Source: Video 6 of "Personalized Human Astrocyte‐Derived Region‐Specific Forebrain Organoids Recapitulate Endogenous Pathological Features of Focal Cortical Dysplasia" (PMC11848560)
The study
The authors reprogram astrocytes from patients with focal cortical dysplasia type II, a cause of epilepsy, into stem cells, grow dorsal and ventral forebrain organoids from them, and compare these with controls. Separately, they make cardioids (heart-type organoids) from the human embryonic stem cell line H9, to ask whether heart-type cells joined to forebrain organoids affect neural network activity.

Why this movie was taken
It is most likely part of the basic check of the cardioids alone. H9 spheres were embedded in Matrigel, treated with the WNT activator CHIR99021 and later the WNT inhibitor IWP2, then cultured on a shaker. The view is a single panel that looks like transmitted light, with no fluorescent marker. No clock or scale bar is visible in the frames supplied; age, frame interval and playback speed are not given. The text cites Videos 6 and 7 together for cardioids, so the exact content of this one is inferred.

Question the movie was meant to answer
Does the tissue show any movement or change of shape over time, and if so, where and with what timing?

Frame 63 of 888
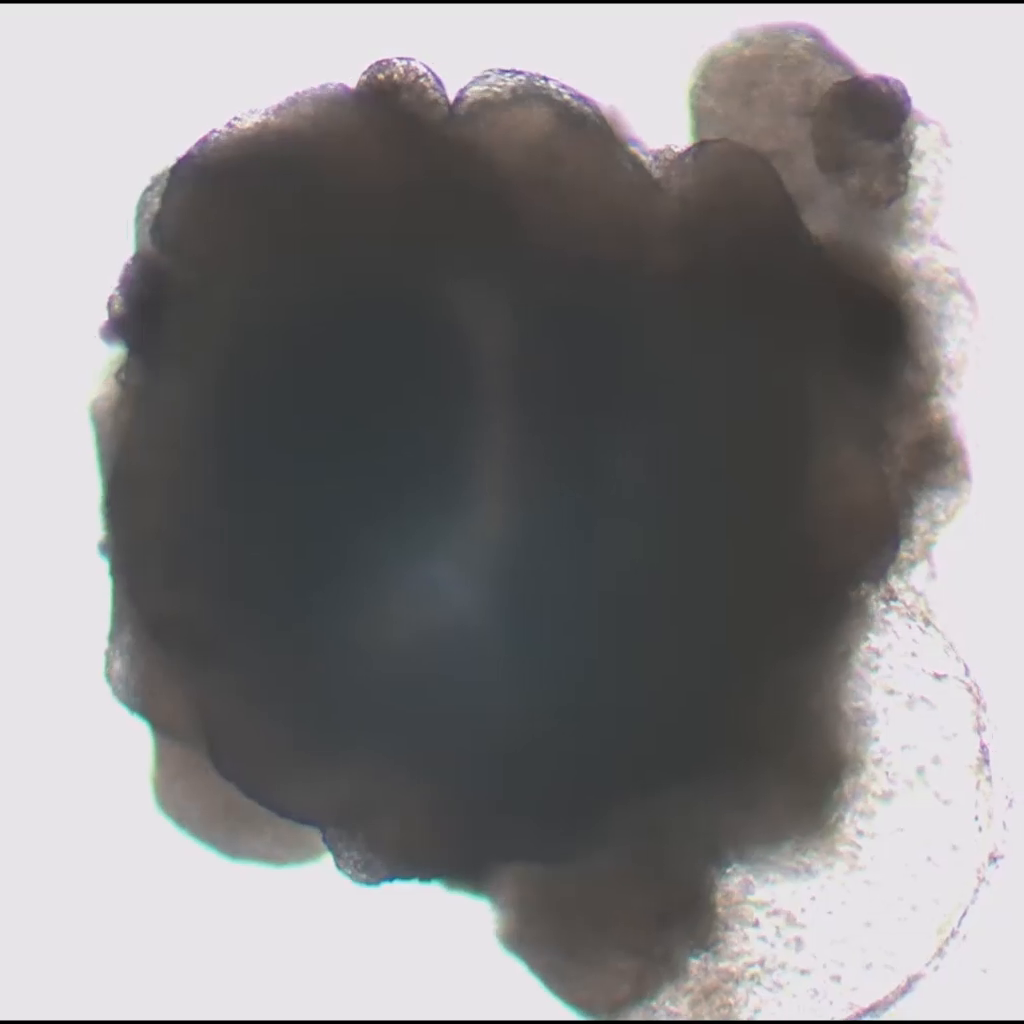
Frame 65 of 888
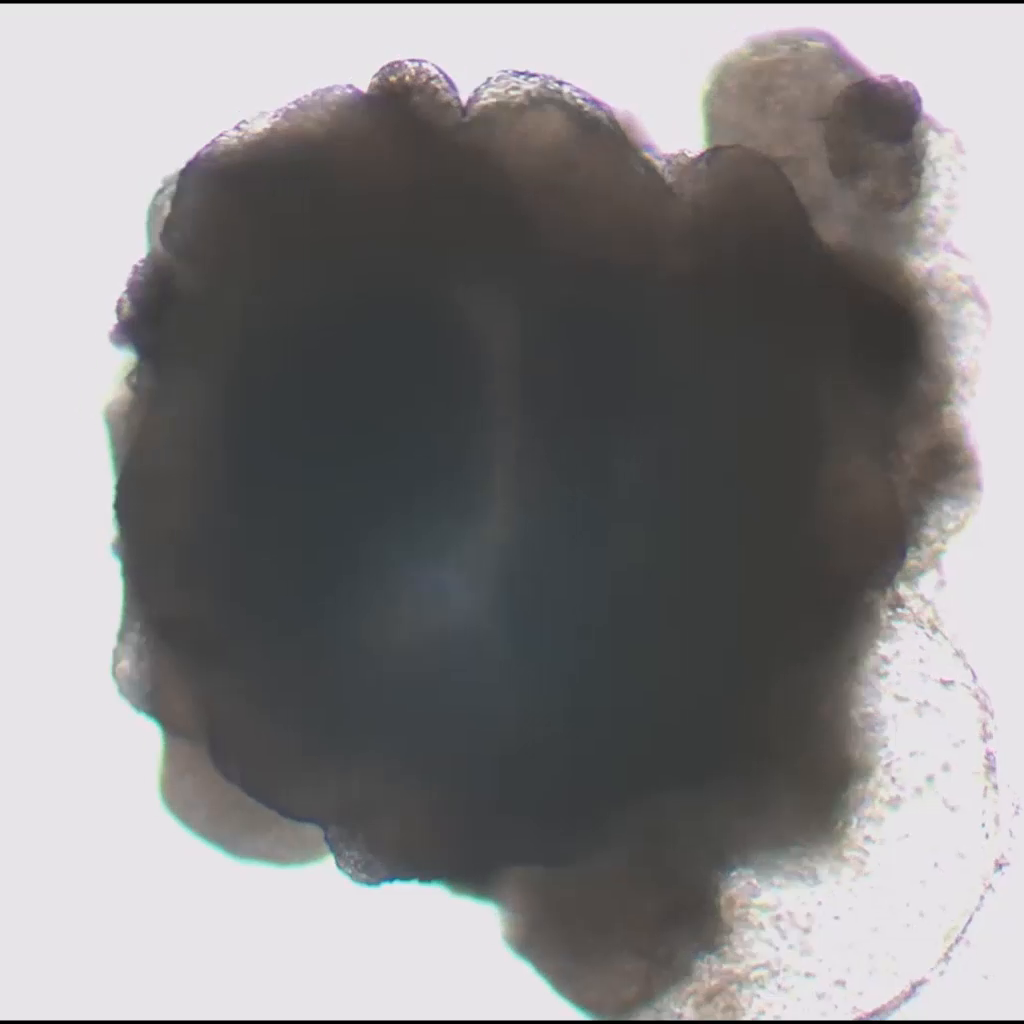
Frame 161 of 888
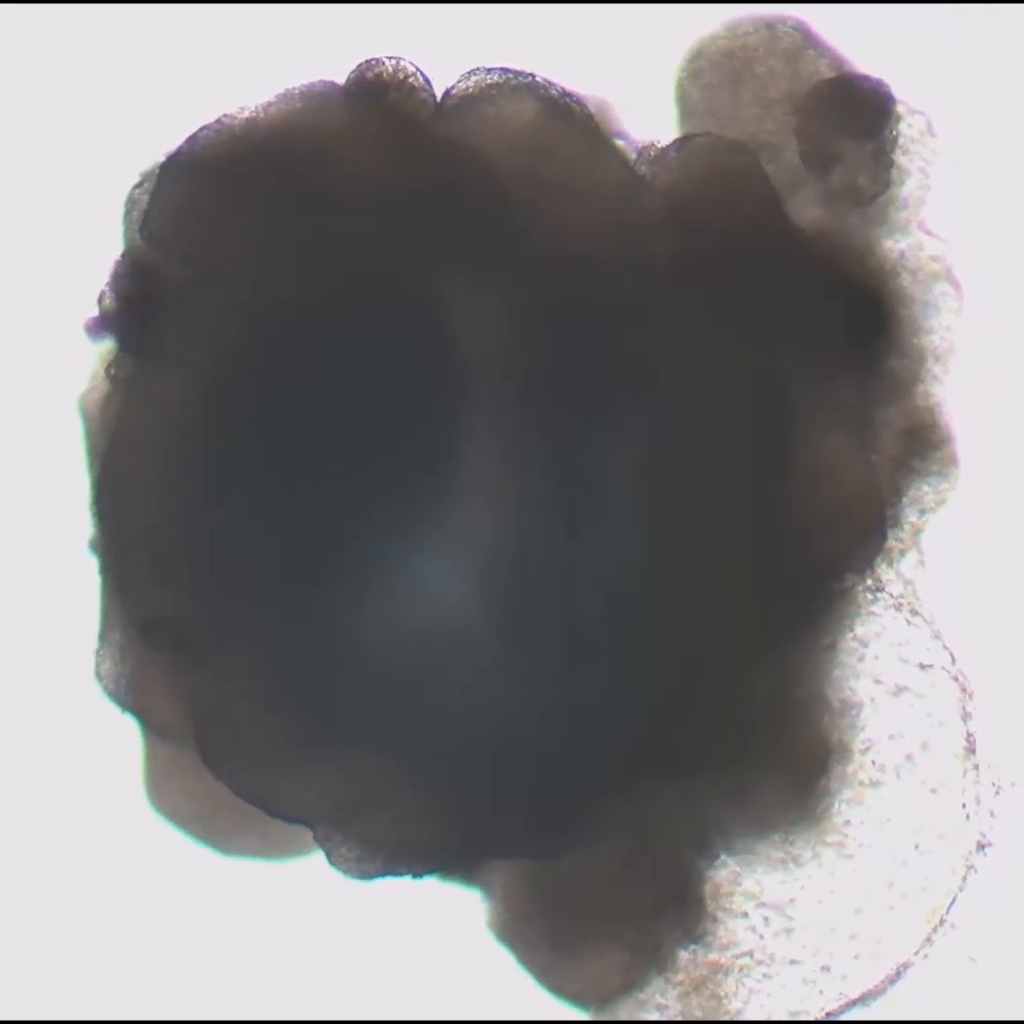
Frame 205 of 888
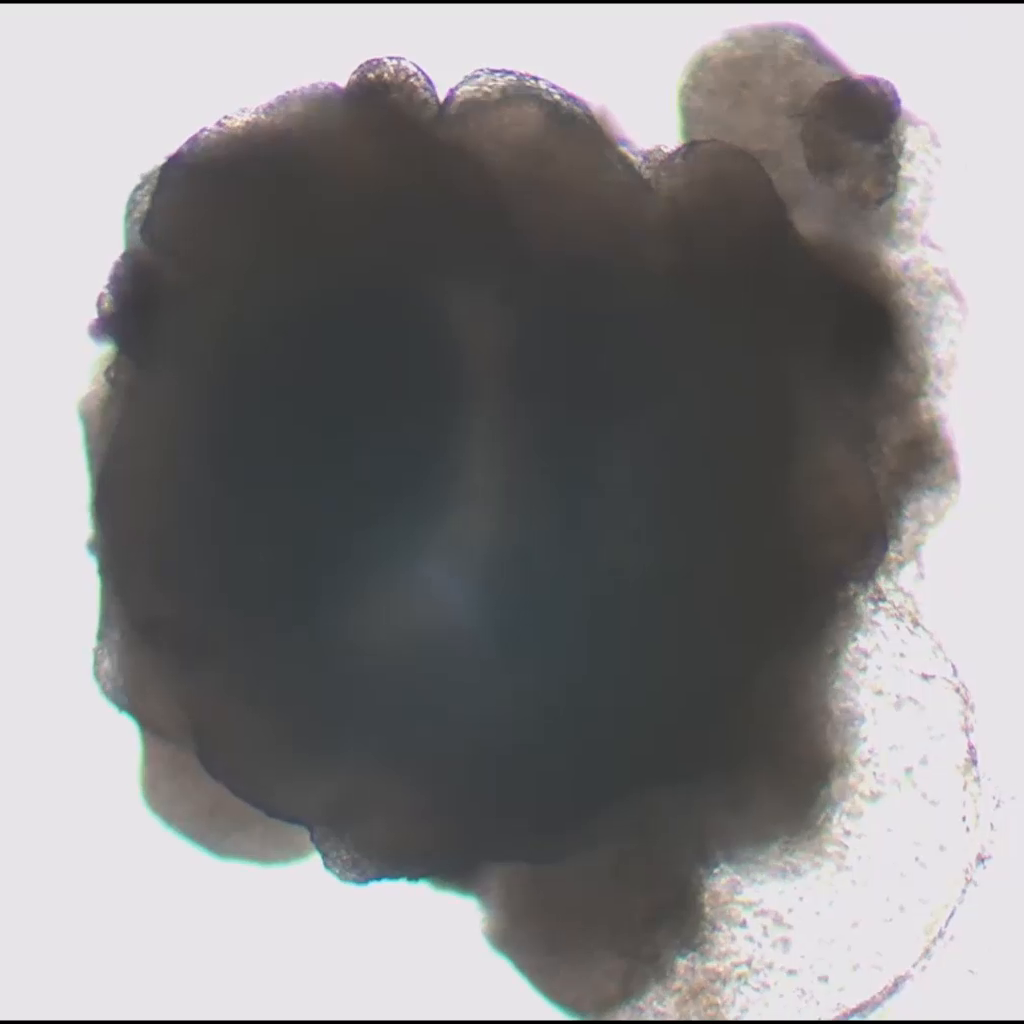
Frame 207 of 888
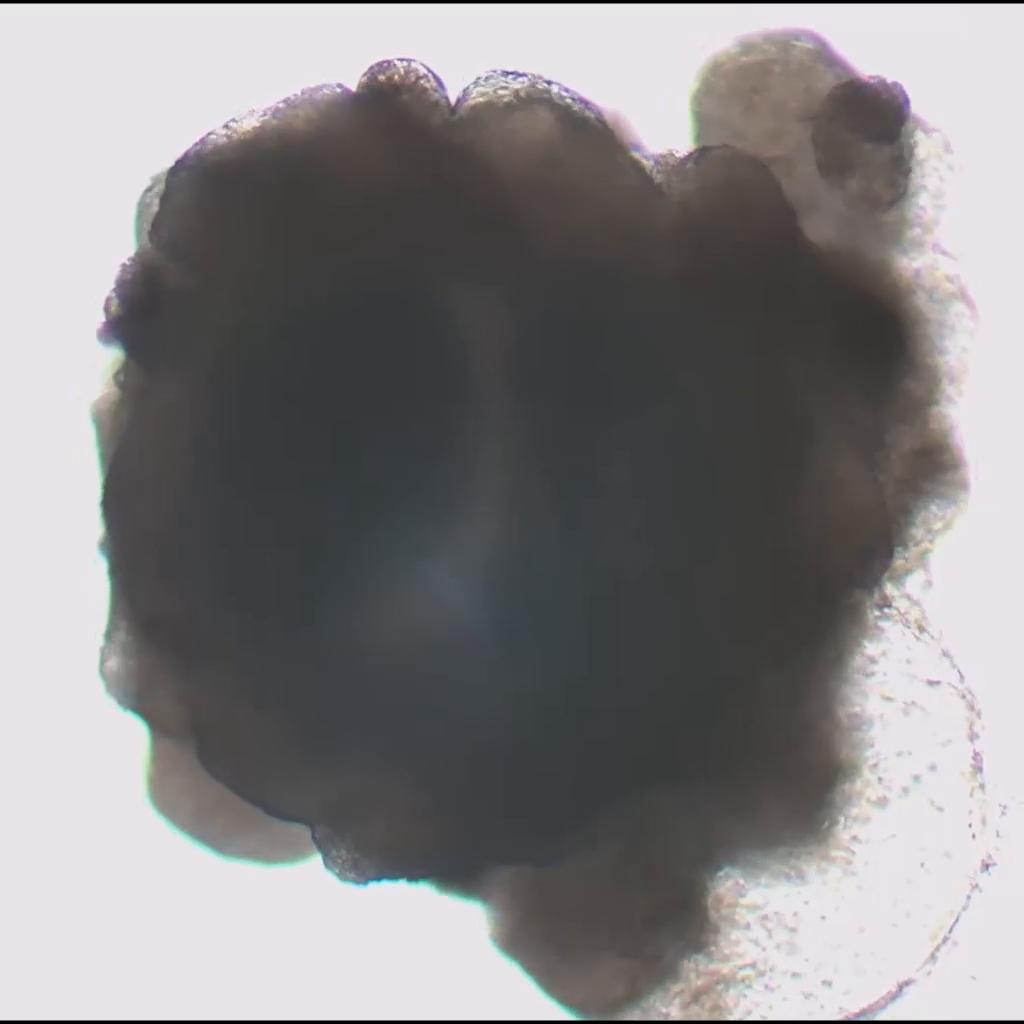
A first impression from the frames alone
Eight of ten strokes fit one uninterrupted clock, and both off-clock strokes are early and weak. From my noted onsets (about 62, 137, 204, 278, 321, 416, 565, 708, 779, 836), a single grid of about 71.7 frames fitted from the first to the ninth stroke passes within about 5 frames of eight onsets. It does so across silent slots near 349, 492 and 636. The exceptions, 321 and 836, both come early and are both weaker than the stroke before. The stroke at 416 lands only about 5 frames off the grid, so the early stroke at 321 did not clearly reset the clock. Established knowledge: in cardiac tissue a pacemaker can keep phase while some impulses fail to exit, or can be protected from reset by an ectopic beat. Inference: a hidden, steadily firing pacemaker region with intermittent exit block, plus a second site giving occasional early beats. This reading covers the final 57-frame gap better than simple beat dropping, but the grid was chosen after seeing the data and ten events are few.

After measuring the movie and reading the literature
Heart organoid skips beats near its basic rhythm
In one short movie of one lab-grown heart organoid, eight of ten contractions fall close to a steady rhythm despite two long pauses and an early beat, but this is too few to show that a hidden clock kept running or that early beats began at a second site.

The heart organoid in this movie beats as a whole ten times. Measured at its textured rim, strokes begin at frames 62, 137, 204, 278, 321, 417, 565, 708, 779 and 836, as the first reader noted. Eight of ten fit a period of 71.6 frames within 4 frames; those at 321 and 836 come early. Creep between strokes is smooth, so cuts in the film are unlikely. This is one organoid in one movie, and no other movie opened repeats the recording.

The decisive tests cannot be run here: there is no electrical signal, and ten strokes are too few. With the grid free to move, shuffled intervals catch eight beats 13% of the time, and a pacemaker reset by the early beat but recovering after a random delay does so 28% of the time. A hidden clock is therefore compatible with the timing, not established by it.

What is seen is a familiar cardiac pattern (established knowledge). Two intervals, 148 and 143 frames, are close to two cycles. One early stroke plus its pause adds to 139 frames, also nearly two. Strict reset with a one-cycle pause did not happen, but that is the only early beat whose next beat was recorded, and the stroke after it is the one furthest off the grid. Human cardiac spheroids are phase-reset by stimuli (PMC12900431), so protection from reset is the claim that needs proof.

Only two slots, near 492 and 637, are truly silent; 349 and 851 fall within the early strokes. No rim motion was resolved in either, although a quarter-pixel whole-frame pulse was detectable. Local or electrical activity remains untested.

The second-site idea is undecided. Early strokes are weaker in 2 of 2 cases, but stroke size follows the preceding interval throughout (rank correlation 0.90), so ordinary restitution suffices. The order of movement around the rim resembles that of the strokes just before (correlations 0.97 and 0.94). Against this, the two early strokes have the widest timing spread of all ten; slower spread in part-recovered tissue or a changed origin would both do that. In Video 7 at least three displayed beats of about fifty start away from the usual left side, so changing start sites occur in a cardioid of this study, as known from flat cultures (PMC8920264). Whether those beats are early cannot be told from the replay.

The paper says cardioids contract rhythmically and plots a regular electrode train; the passages read do not discuss irregular beats. Best judgement: real, ordinary irregular beating, with the cause of missed and early beats unknown. Hundreds of beats with simultaneous electrode recording would settle it.

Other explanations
(1) Hidden clock keeping phase, with missed exits: for, residual SD 2.1, lag-1 correlation of cycles -0.84 (only 7 values, two of them halved and one averaged), strict reset matches in only 2% of simulations. Against, 13% of shuffles and 28% of random-pause resetting simulations match; the first beat after the early stroke is the largest residual; no exit-block signal was measured. 0.3.
(2) Reset by the early beat, a slow recovery, then two failed discharges: for, 28% of such simulations match; against, the pause must land near the old grid by chance. 0.45.
(3) Free irregular beating, multiples by chance: 2-13% depending on null. 0.2.
(4) Edited or dropped frames: against, smooth creep and similar stroke duration. Re-encoding would hide a small cut at rest. 0.03.
Separate question, a second origin for early beats: against, latency maps resemble the strokes just before (r=0.97 for 278/321; 0.94 for 779/836). For, their rms differences (0.34 and 0.33 frame) are at the top of the consecutive-pair range (others 0.18-0.33) and their latency spread is the largest. Gradual drift also changes the maps. Conduction delays displayed in Video 7 are about 6-16 ms, below one frame if Video 6 runs near 30 frames per second (unverified), so motion cannot settle this. 0.4.

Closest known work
Nearest opened: PMC12900431 (passages). Spheroids of human iPSC cardiomyocytes are phase-shifted by stimuli, a result used to model modulated parasystole; spontaneous frequency 0.33-1.26 Hz. Same: human cardiac clusters and reset by early beats. Differs: imposed stimuli, hiPSC spheroids. It makes reset the default expectation and so counts against a protected clock. Left as new: only a description of two near-double pauses and one compensatory pause, unprompted, in one hESC cardioid.
PMC8920264 (opened, passages): pacemaker region moves between beats in 2D stem-cell-derived cardiomyocyte cultures; same kind as the changing start sites in Video 7, without a missed-beat grid.
PMC6773847 (opened, passages): beat-interval variability of hESC and hiPSC cardiomyocytes; most Poincare plots ellipsoid; no exit block in the passages found.
PMC8802108 (opened, passages): fast episodes alternating with long pauses in human cardiac bodies under aminophylline.
PMC10915086 (opened, passages): array recordings of pacemaker cells; no exit block in the passages found.
PMC4722014 (not opened, abstract): a patient's ectopic atrial rhythm with exit block, the long interval twice the short.

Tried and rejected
Frame splices: unlikely, smooth creep and no jump. Motion in silent slots: none resolved, with a whole-frame added-pulse control but no local one. Latency maps as a test of origin: inconclusive; high correlation, but the early strokes have the widest spread. Early-beat weakness as a sign of a second site: rejected as evidence, amplitude tracks interval. Video 7 as a timing test of ectopics: rejected, replay is display-driven and interrupted by a device menu; for what it is worth, the beat from the lower right came at an ordinary replay interval (30 frames), not early. The final 52-frame gap as support for the clock: rejected, slot 851 lies inside the last stroke and the next (about 923) is after the movie ends.

